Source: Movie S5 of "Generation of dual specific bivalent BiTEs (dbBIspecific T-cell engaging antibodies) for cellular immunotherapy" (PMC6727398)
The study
The authors use Click chemistry to join two intact antibodies at their hinge regions, one against the T-cell protein CD3 (OKT3) and one against the tumour antigen CEA (M5A). They coat activated human T cells with the product, called dbBiTE, and test how the coated cells act on tumour cells with or without CEA.

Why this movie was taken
It is the control-target movie, paired with a movie using CEA-expressing targets. Activated human T cells coated with dbBiTE (1 µg per 10 million cells) are incubated with MDA-MB-231 human breast carcinoma cells not transfected with CEA. It is a single-panel time-lapse that appears to be transmitted light; no fluorescent marker is mentioned or visible, and no labels distinguish the two cell types. There are 451 frames. Frame interval, total duration, effector-to-target ratio and scale are not given for the movie, and no clock or scale bar is visible.

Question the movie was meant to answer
How do the tumour cells and the coated T cells behave over time when the targets lack CEA?

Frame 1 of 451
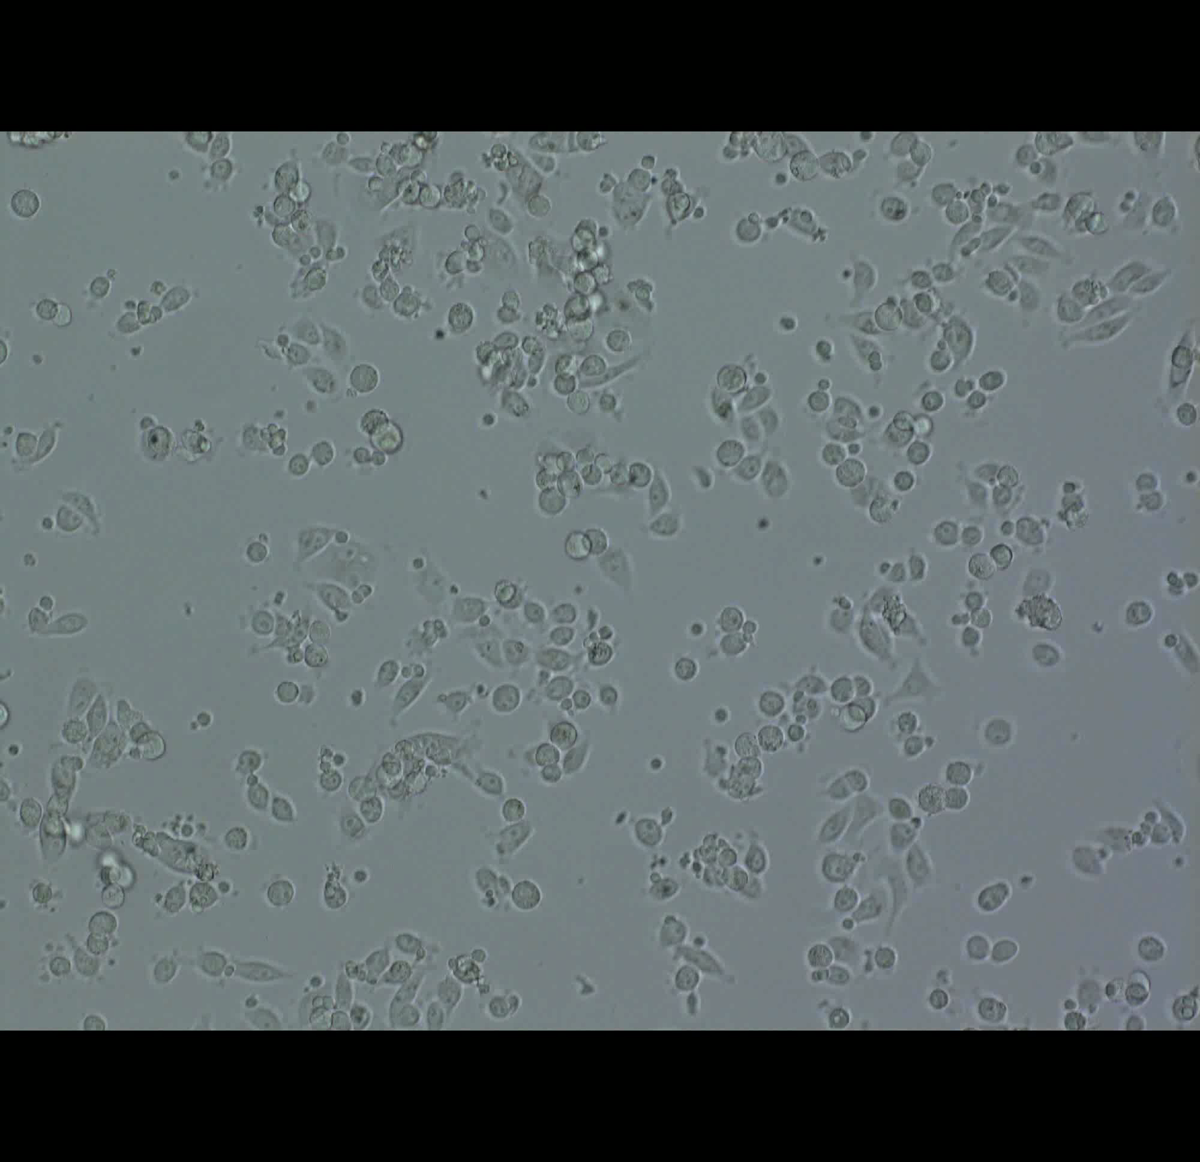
This co-culture tests whether armed T cells leave a tumour cell alone when it lacks their target. The dbBiTE's OKT3 half holds onto CD3 on the activated T cells, leaving its M5A half free to grip CEA. On a CEA-bearing target, that bridge would cluster CD3, build an immune synapse and direct perforin and granzymes into the tumour cell. These MDA-MB-231 cells were not given CEA, so contacts should stay brief and non-lethal, though bivalent OKT3 could still stimulate the T cells, and mismatched donor cells could kill at a low level by other routes.

At the start, many tumour cells are alive and attached: flat, spindle or teardrop-shaped cells with visible nuclei and tapering protrusions, as expected of this mesenchymal-like line. Many larger round cells are probably tumour cells still spreading after plating or rounding for division, and the smallest round cells, single or touching larger ones, are most likely T cells; without labels, size and shape are the only guide, and activated blasts overlap with rounded tumour cells. A few coarse, granular clumps suggest some cells are already dying or are packed with adherent small cells. Small cells already touch tumour cells in places, but one frame cannot separate engagement from chance settling. Open substrate leaves the tumour cells room to spread and divide.

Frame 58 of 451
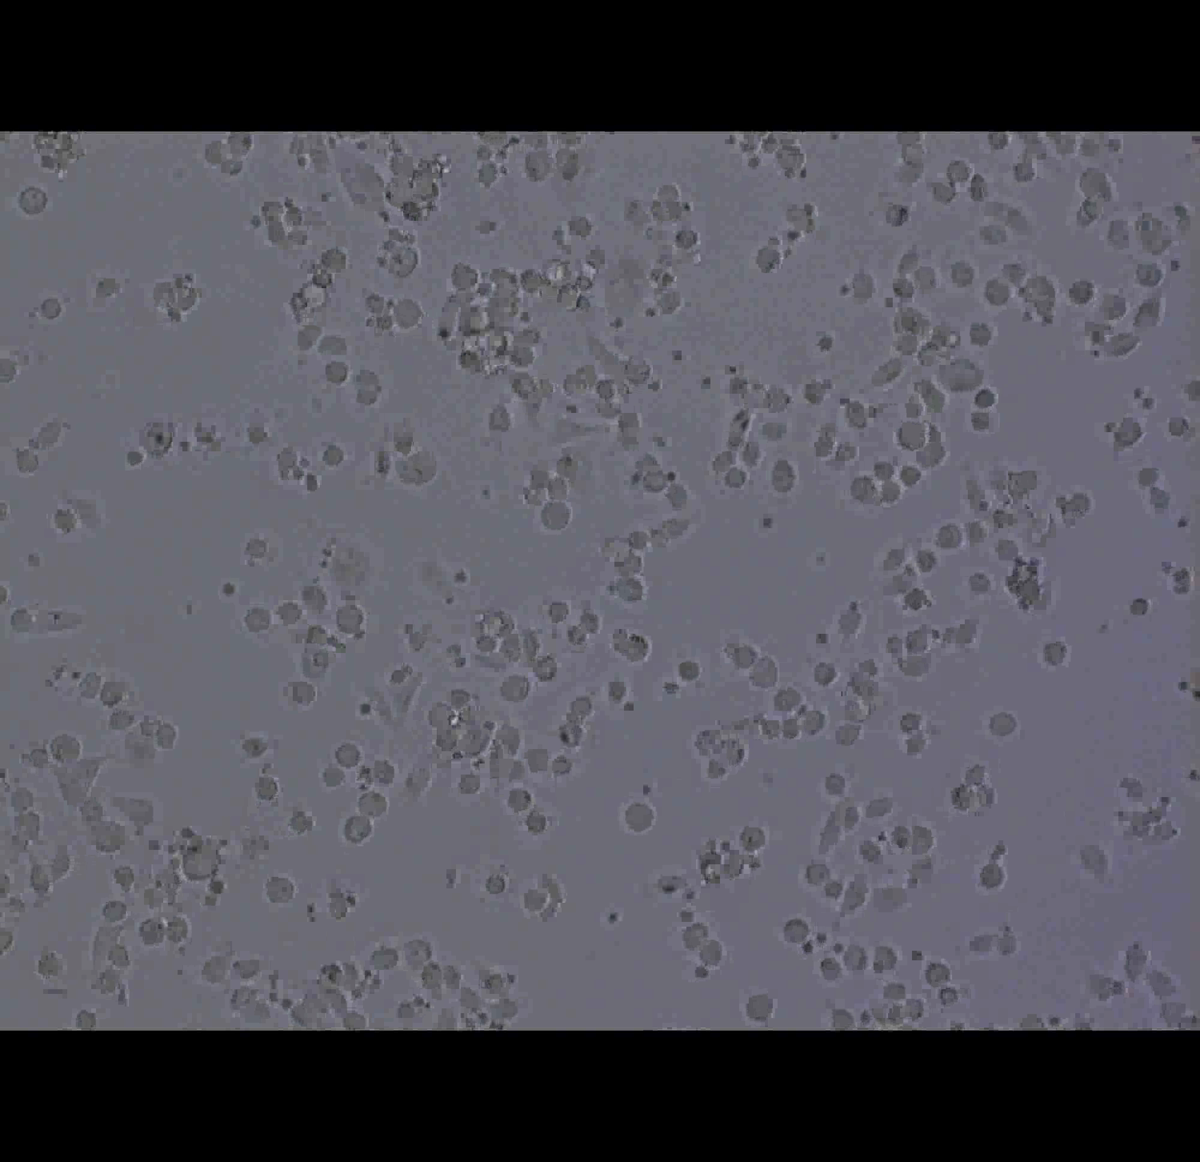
The co-culture is rearranging without a wave of tumour-cell death, as expected if the M5A half of the dbBiTE has nothing to grip. Cells crawl and regroup: the dense aggregate near the top centre reshapes and shifts, and the small group left of it compacts, while isolated round cells barely move. Probably motile T cells and migrating tumour cells both contribute, with activated T cells also sticking to one another or to tumour cells through integrins; clustering alone does not show a killing synapse.

Some tumour cells still hold spindle or triangular shapes, and a few broad, thin cells have spread on the substrate, so adhesion and the actin cytoskeleton still work in them. Many others are round, which could mean incomplete spreading, division or early injury; blurred compression hides the membrane detail needed to decide. A correction: some of the smallest dark specks never move, so they are probably debris or dead cells rather than T cells.

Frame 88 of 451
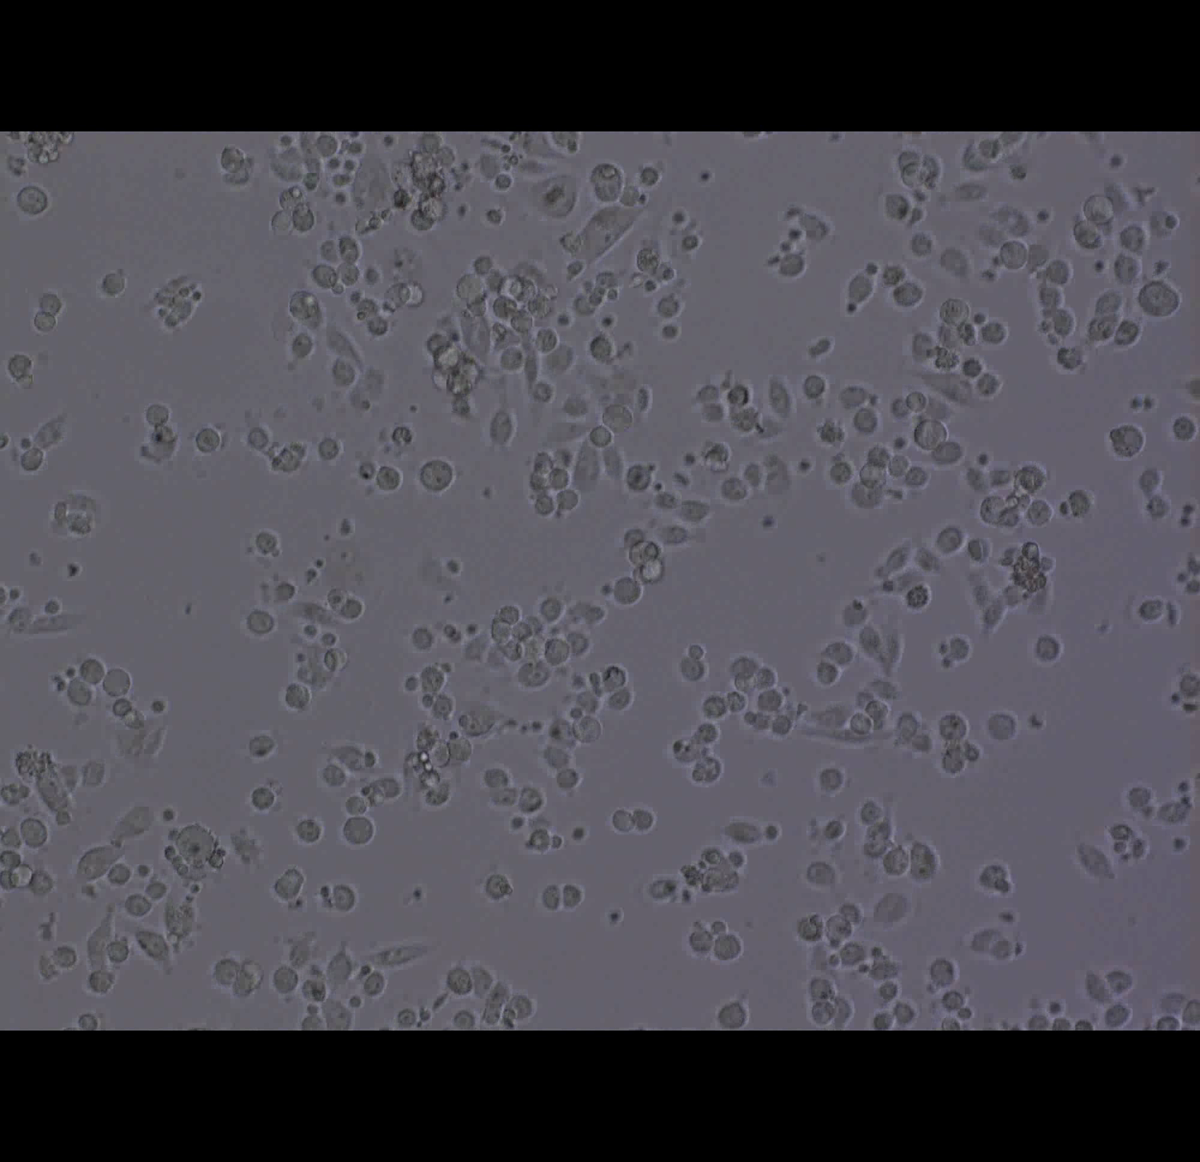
The tumour cells are still adhering and probably dividing beside the armed T cells, which fits targets that give the M5A half nothing to bind. One large, isolated round cell in the open lower-central area stays single and smooth for about the first half of the interval, throws out pale surface blebs, and is now two smaller touching round cells. That is most likely mitosis, with the cortex blebbing as cytokinesis begins, and its size suggests a tumour cell, although an activated T-cell blast can also divide.

Elsewhere, broad and teardrop-shaped cells show clear nuclei and extended protrusions, so their adhesions and cytoskeleton are working; part of their apparent increase comes from reduced compression blur. The dense upper-central aggregate loosens into smaller groups, favouring reversible adhesion and crawling over stable, synapse-like binding.

Death is not excluded: a coarse granular clump has formed near the left edge, and older clumps persist, including a large cell ringed by small bodies. These could be blebbing cells or attached small cells, but they remain scattered, consistent with background loss or low-level CEA-independent killing.

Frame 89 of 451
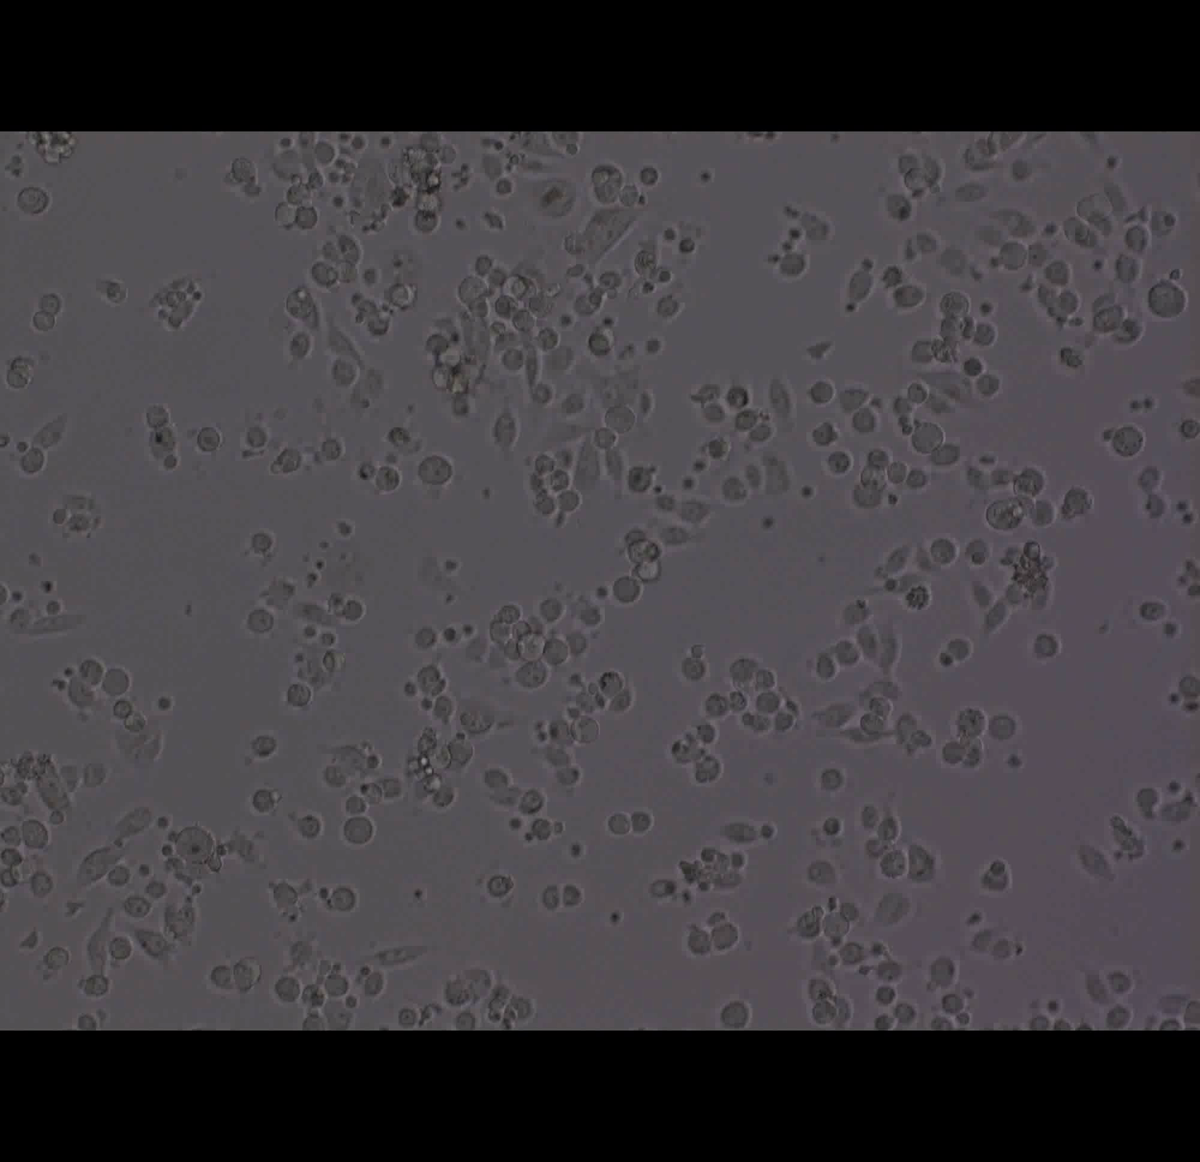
The tumour cells mostly hold their positions, while small cells and cell surfaces beside them change quickly, as expected if motile T cells probe without forming lasting CEA bridges. Spindle and teardrop cells remain attached, and the two cells from the probable division stay side by side, each round and separately bounded, which supports completed cytokinesis.

Several rough-surfaced cells change noticeably. Right of centre, one knobbly cell becomes smoother, with a short projection, and a nearby coarse body now appears as two round cells. This favours reversible blebbing, ruffling or shifting attached cells over irreversible death in those cases, so rough texture alone was a weak sign of dying.

Other cells still look injured: the coarse clump at right persists, and the small cell to its lower left stays strongly knobbly, probably blebbing. No new wave of loss is visible. The cells move no further than in other single steps, so the abrupt dimming is only a change of lighting, though sharper outlines may exaggerate texture.

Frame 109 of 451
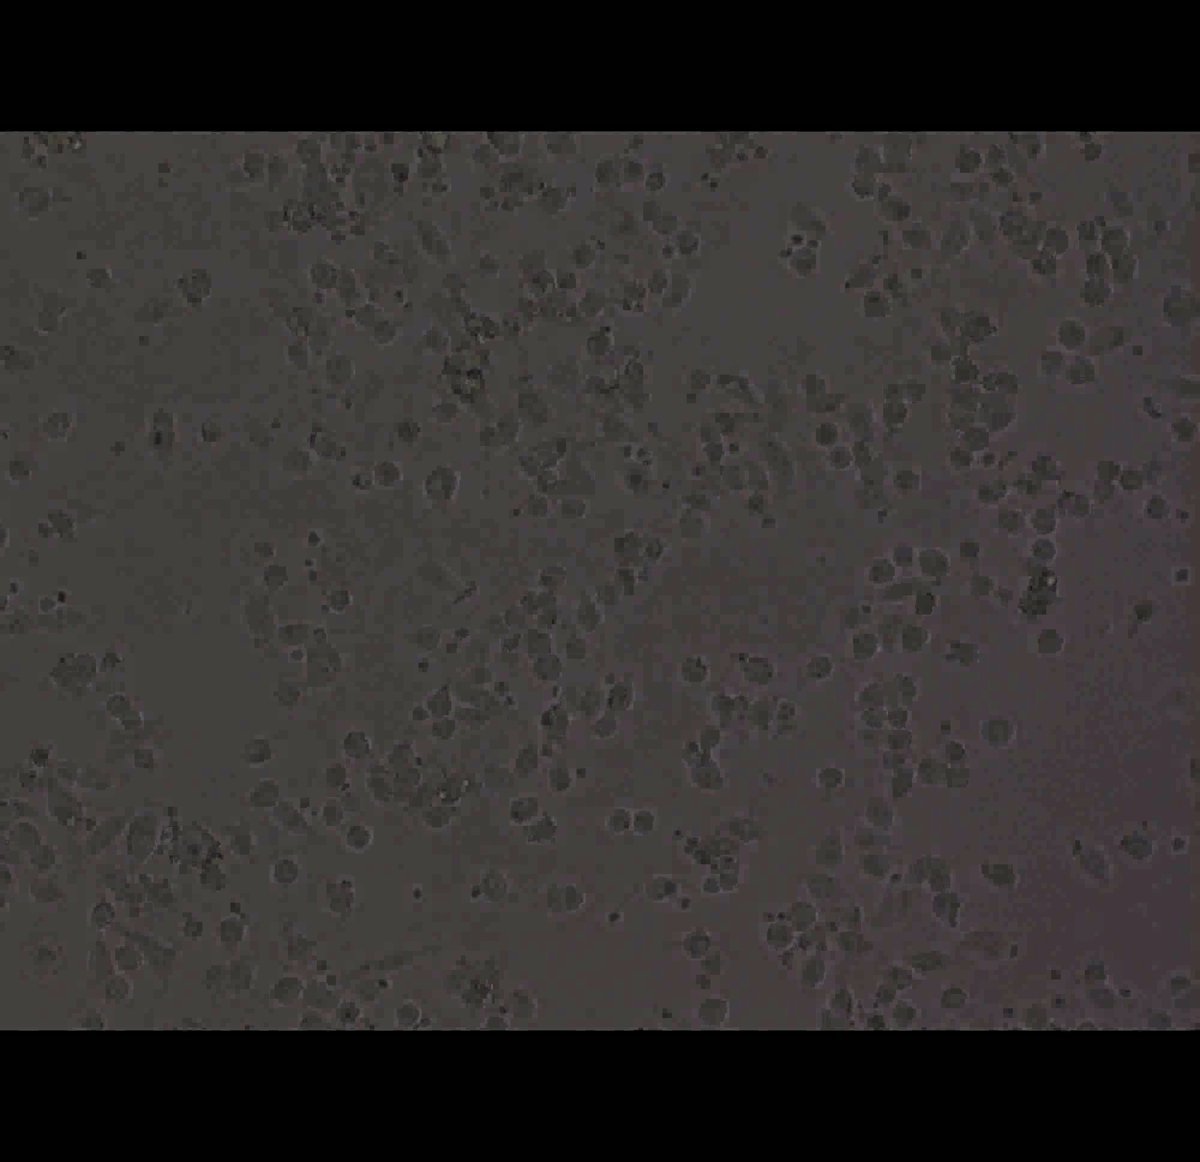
The co-culture is still turning over its contacts while at least one more cell probably divides, so the armed T cells are not clearing these CEA-negative targets. A large round cell toward the right edge carries a small dark body, probably a T cell, at its surface, yet it becomes irregular and resolves into two smaller touching cells that stay together as they shift. This repeats the earlier probable mitosis and again suits a rounded tumour cell; here contact with a small cell neither killed it nor stopped its division. The earlier daughter pair is still side by side.

Other groups loosen. The compact central cluster opens into a string of cells, and the large, vacuole-like body above the right-hand granular clump gives way to several small round cells. It was probably a pile of overlapping cells, although break-up of an injured cell could look similar. Such exchange favours weak, integrin-based adhesion over stable synapses.

The granular clump compacts but persists, probably as dying cells. Late compression blur hides thin protrusions, so the apparent loss of spindle shapes cannot be read as tumour-cell detachment.

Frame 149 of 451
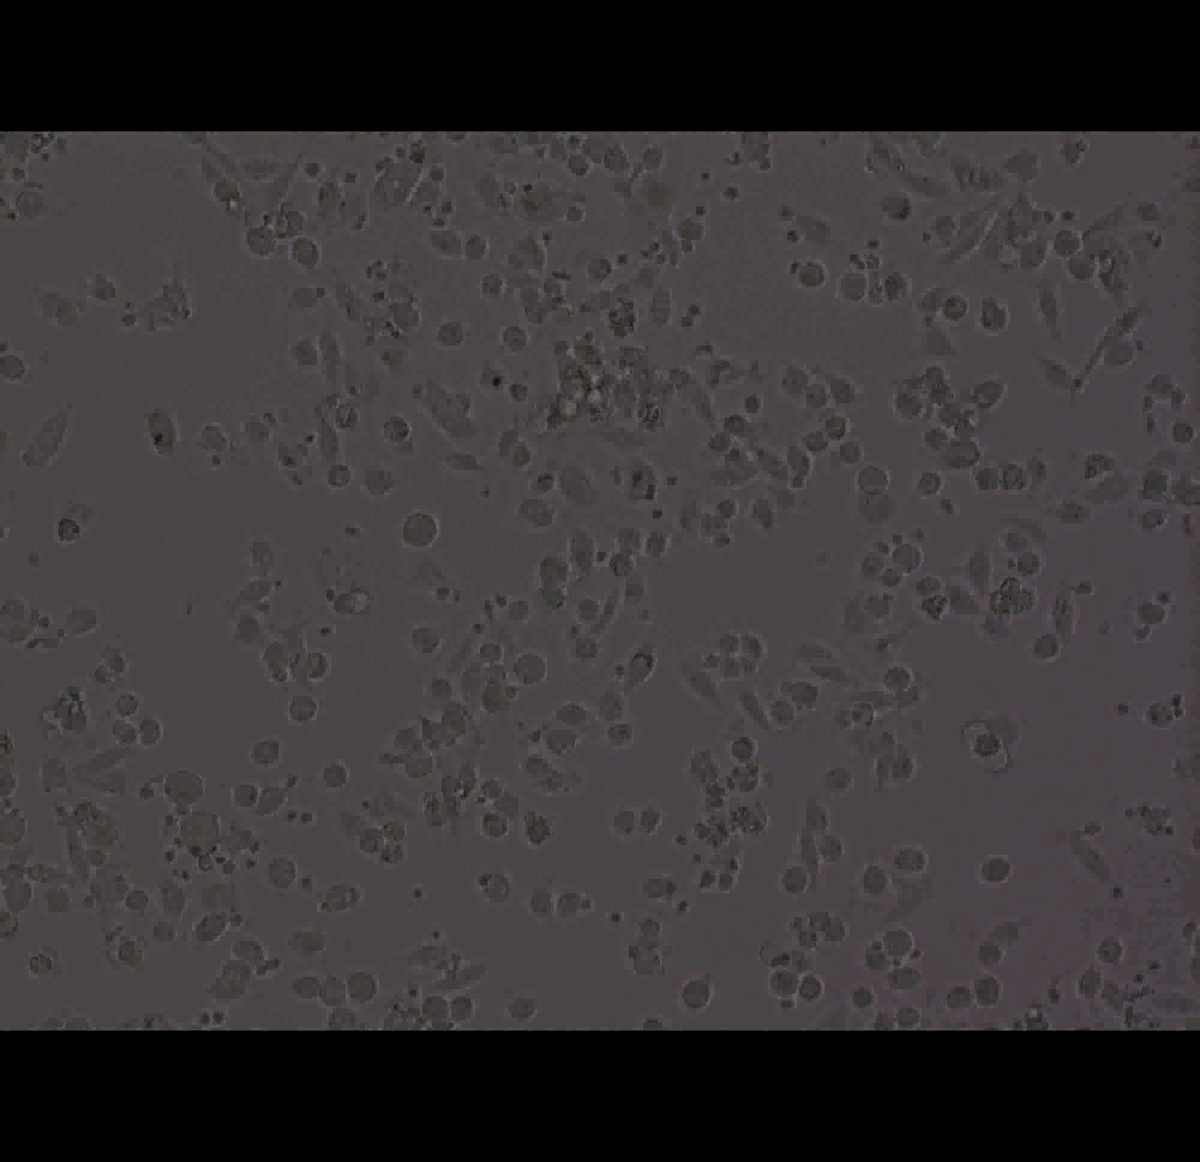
The tumour cells keep spreading beside the armed T cells, while crowding and a few scattered injuries make some cells hard to read. Long spindle cells with tapered ends are again evident, especially in the upper-right groups, so their adhesions and cytoskeleton still work. This supports the earlier view that their apparent loss was compression blur. The first probable daughter pair remains together, and small clusters keep regrouping, consistent with weak, reversible contacts.

One isolated round cell toward the lower right stays smooth throughout, but a small group moves in from its left, repeatedly changing shape, and comes to lie against it. That group now looks like a dark core between two clear, swollen bodies. Membrane ballooning of a dying neighbour would explain this, but so would rounded cells stacked out of the focal plane; the round cell itself survives beside them. The upper-central aggregate also gathers swollen, bright-centred bodies, perhaps dying cells or overlapping live ones. Left of centre, a lone cell drifts and becomes large and smooth-edged, through either mitotic rounding or swelling; whether it divides will help decide.

